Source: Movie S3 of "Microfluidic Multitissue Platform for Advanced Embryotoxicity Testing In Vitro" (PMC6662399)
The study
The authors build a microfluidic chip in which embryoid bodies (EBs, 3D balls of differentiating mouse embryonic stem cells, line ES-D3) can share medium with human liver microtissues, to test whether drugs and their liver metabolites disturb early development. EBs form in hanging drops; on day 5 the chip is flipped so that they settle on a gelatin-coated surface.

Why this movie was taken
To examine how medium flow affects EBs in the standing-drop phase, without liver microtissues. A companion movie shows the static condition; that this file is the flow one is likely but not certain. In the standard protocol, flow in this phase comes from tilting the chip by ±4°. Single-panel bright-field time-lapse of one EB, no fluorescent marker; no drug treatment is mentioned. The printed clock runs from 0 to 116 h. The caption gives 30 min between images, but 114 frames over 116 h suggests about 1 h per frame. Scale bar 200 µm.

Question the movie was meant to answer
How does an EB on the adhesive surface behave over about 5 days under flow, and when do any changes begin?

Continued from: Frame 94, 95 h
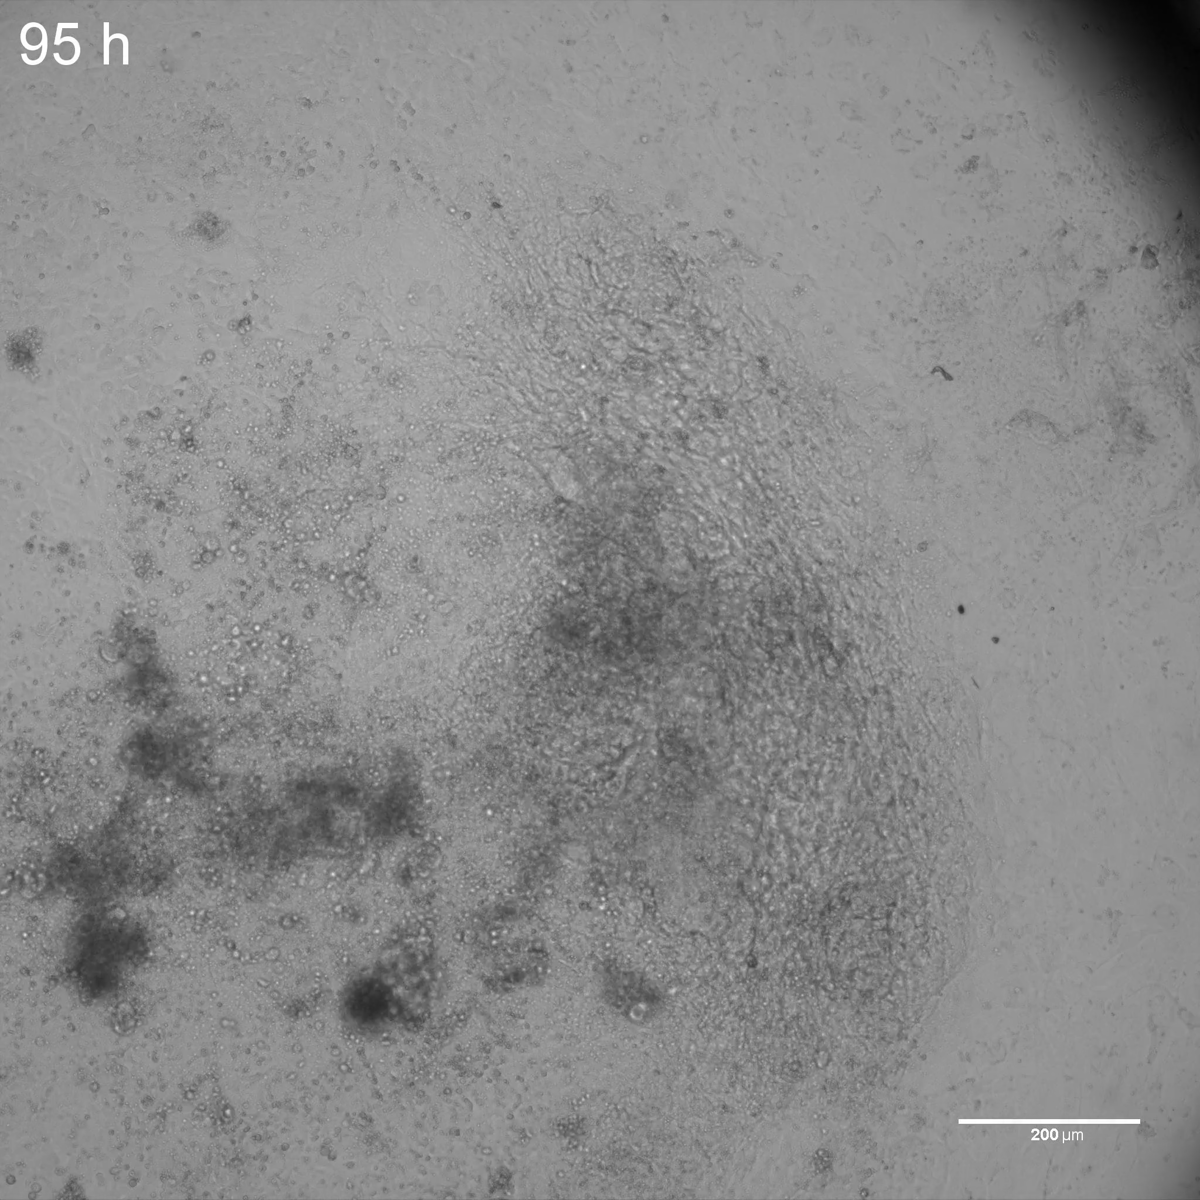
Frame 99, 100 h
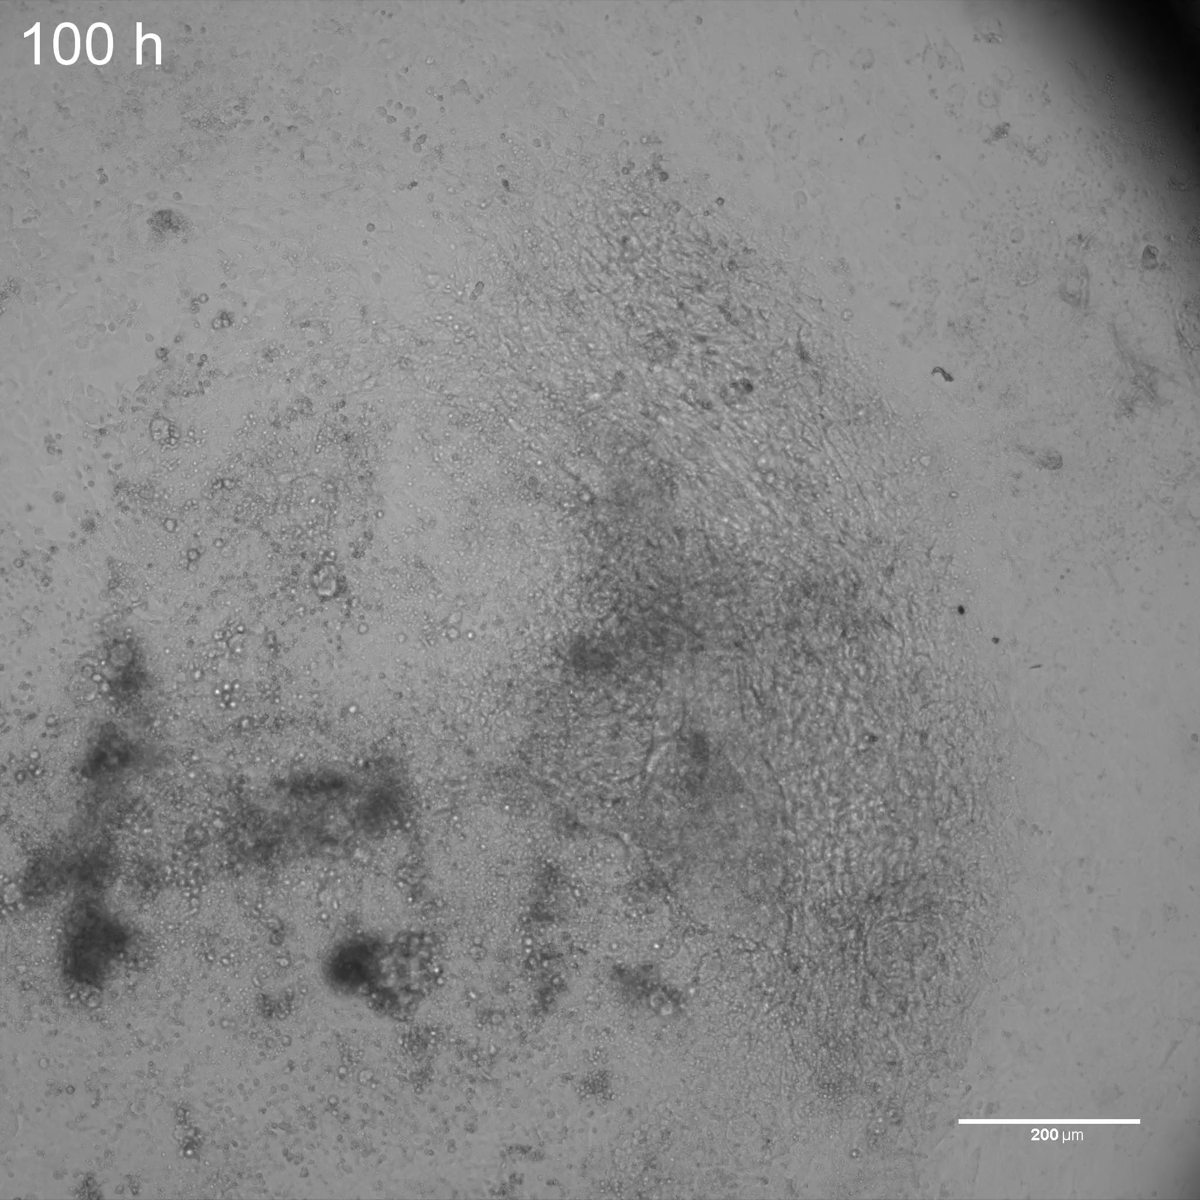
The outgrowth keeps spreading and thinning the old embryoid body, with no abrupt change in behaviour. The packed front gains roughly 25–45 µm in five hours, close to its pace over the previous 15 h, though its edge is diffuse. Elongated cells behind it lie side by side in streaks, as expected in crowded tissue under tension. The central dense mass follows by up to 45 µm, carrying a small slit with it. Outward-moving clumps on the opposite side still fit a thin migrating sheet.

The separating masses do not all move alike: on the ragged side, an upper lump shifts about 50 µm outward while the darkest one barely moves. Local differences in adhesion probably decide which tissue is pulled along.

The compact knot persists, but its dark core swings around the bubbly lobe, mostly within two hours. It is therefore probably loosely held on the layer below, turned by uneven traction or medium movement. Heart-like beating cannot be judged at hourly intervals.

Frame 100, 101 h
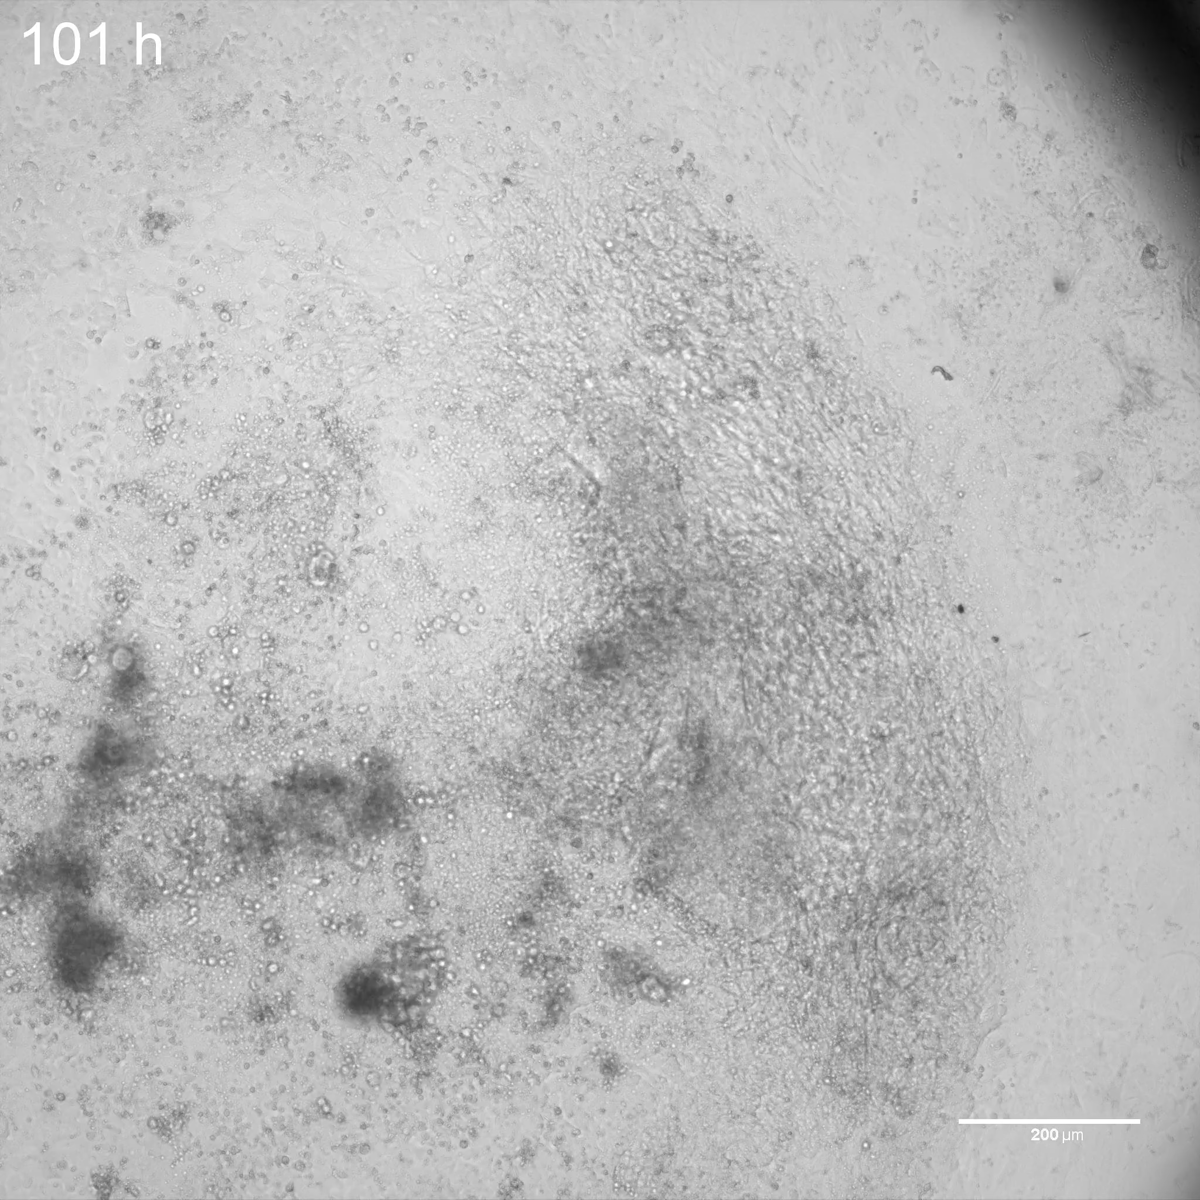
The outgrowth's main layers hold together while loosely held material is rearranged. The brighter image comes with displaced debris: some clumps near the chamber edge disappear or can no longer be matched, while two dark floor marks stay put. A medium exchange or brief handling is a possible cause, but is not visible. Sharper-looking cells are therefore not evidence of differentiation.

The attached tissue changes more modestly. The dense central mass moves about 15 µm toward the packed front, and the darkest mass on the ragged side shifts a similar distance the other way. Traction probably still pulls the old body apart, so that dark mass is not fixed, though it barely moved over the previous five hours. The front advances at most slightly.

The compact knot moves more: its dark core swings another 30–35 µm while its bubbly lobe largely stays in place. This supports weak anchorage on one side, with uneven cell traction or moving medium turning it.

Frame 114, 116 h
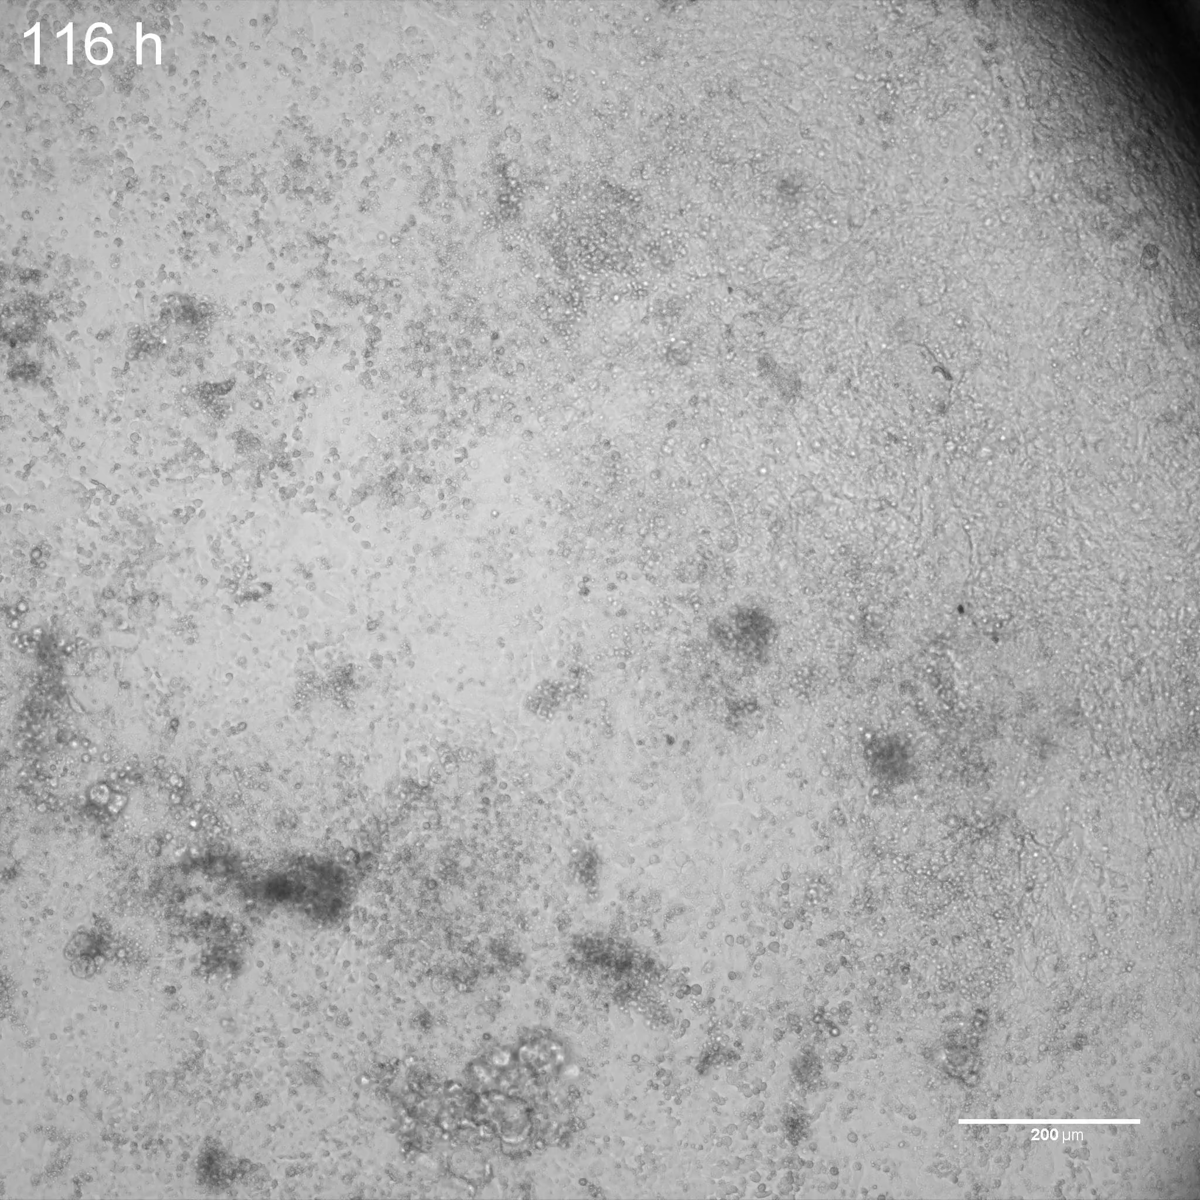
The outgrowth suddenly speeds up, reaches the chamber edge and dismantles most of the old embryoid body. Right after the disturbance at 101 h, its packed front jumps from about 8 to 40–50 µm/h and covers the last 200 µm by about 105–107 h, passing marks that stay fixed on the floor. The tissue behind flows with it, fastest at 101–103 h (about 25–40 µm/h), then slows progressively. Such a burst could follow fresh medium, or tension released when the dense tissue gave way; neither cause is visible. Two clumps of the central mass ride outward by up to about 200 µm, mostly by 111 h, while the broad mass between them thins away. The darkest mass on the ragged side leaves view in the opposite direction.

After 111 h outward movement nearly stalls and the aligned band blurs into a more even sheet, probably because cells meeting the wall lose free space. The remaining clumps mostly hold their places or shift only locally.

The knot loses its dark core between 103 and 107 h, leaving a cluster of bubbly bodies. These may be small cavities or swollen, dying cells. Scattered round cells suggest continuing shedding, but fate and viability need markers.

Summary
An embryoid body on gelatin balances cell–cell cohesion against adhesion to the floor. At first this EB was loose: until about 12 h it wandered up to 75 µm back and forth and turned by up to 20° between images. From 13–14 h it settled, its core now patchy (from 8 h). A flap-like shoulder appeared (22–31 h), then vanished. From 24–25 h it drifted one way without turning, and a bounded, particle-strewn patch grew beside it.

At 40 h, when the floor came into focus, that patch proved to be a thin cell sheet about 300 µm wide. From 44–45 h densely packed cells also fanned out at opposite ends, a taut edge formed between them, and the core thinned. Travel largely stopped by 64 h, and the taut edge gave way to a packed front advancing 8–10 µm/h through 100 h, probably by integrin-based crawling plus proliferation. Traction probably pulled the old body into islands, 670 µm apart by 95 h.

Right after a brightness change at 101 h the front sped up to 40–50 µm/h and reached the chamber edge by about 107 h; outward movement nearly stalled after 111 h. At 116 h a broad cell layer carries scattered clumps and round, probably shed or dying cells.

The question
For this EB the sequence is clear: loose to about 12 h, settled from 13–14 h, drifting one way from 24–25 h, thin sheet present by 40 h and probably earlier, thick outgrowth from 44–45 h, fragmenting by 95 h, broad layer at 116 h. The sheet's true start is uncertain because the focus was above the floor until 39 h.

The published legends and file order make this the flow movie and its companion the static one. The companion EB already shows a rim of spreading cells at 4 h and an outgrowth about 800 µm across at 8 h, and it stays where it landed. Here, anchoring and spreading come many hours later. That fits flow or tilting delaying attachment while the EB is loose, but with one EB each, differences in the EB, coating or handling could explain it too. Flow itself is never visible. Under these conditions outgrowth was delayed, not prevented.

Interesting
1. The EB travels about 270 µm one way between 32 and 49 h, across the time its sheet appears. Collective traction by attached cells probably drives it, with biased flow an alternative; I am moderately confident. Reversing or stopping tilt, traction-force imaging and inhibiting myosin II or integrins would separate these.

2. A thin sheet precedes the packed front, carrying debris outward in several directions. This suggests two migrating populations. EBs on coated plastic attach through primitive endoderm (PMC7599659), so the sheet may be its derivatives, perhaps parietal endoderm; that identity is a guess. Membrane labelling with SOX17, laminin and mesoderm markers would test it.

3. The front accelerates about fivefold within an hour or two of the 101 h disturbance. Fresh medium or released tension could cause this; I cannot choose. Repeating the movie with timed medium changes and with mock handling would decide.

4. The compact knot changes from about 82 h into bubbly bodies by 107 h. It could be cavitating epithelium or swollen, dying cells. Confocal imaging of ZO-1 and podocalyxin, with caspase-3 and a live/dead dye, would decide.

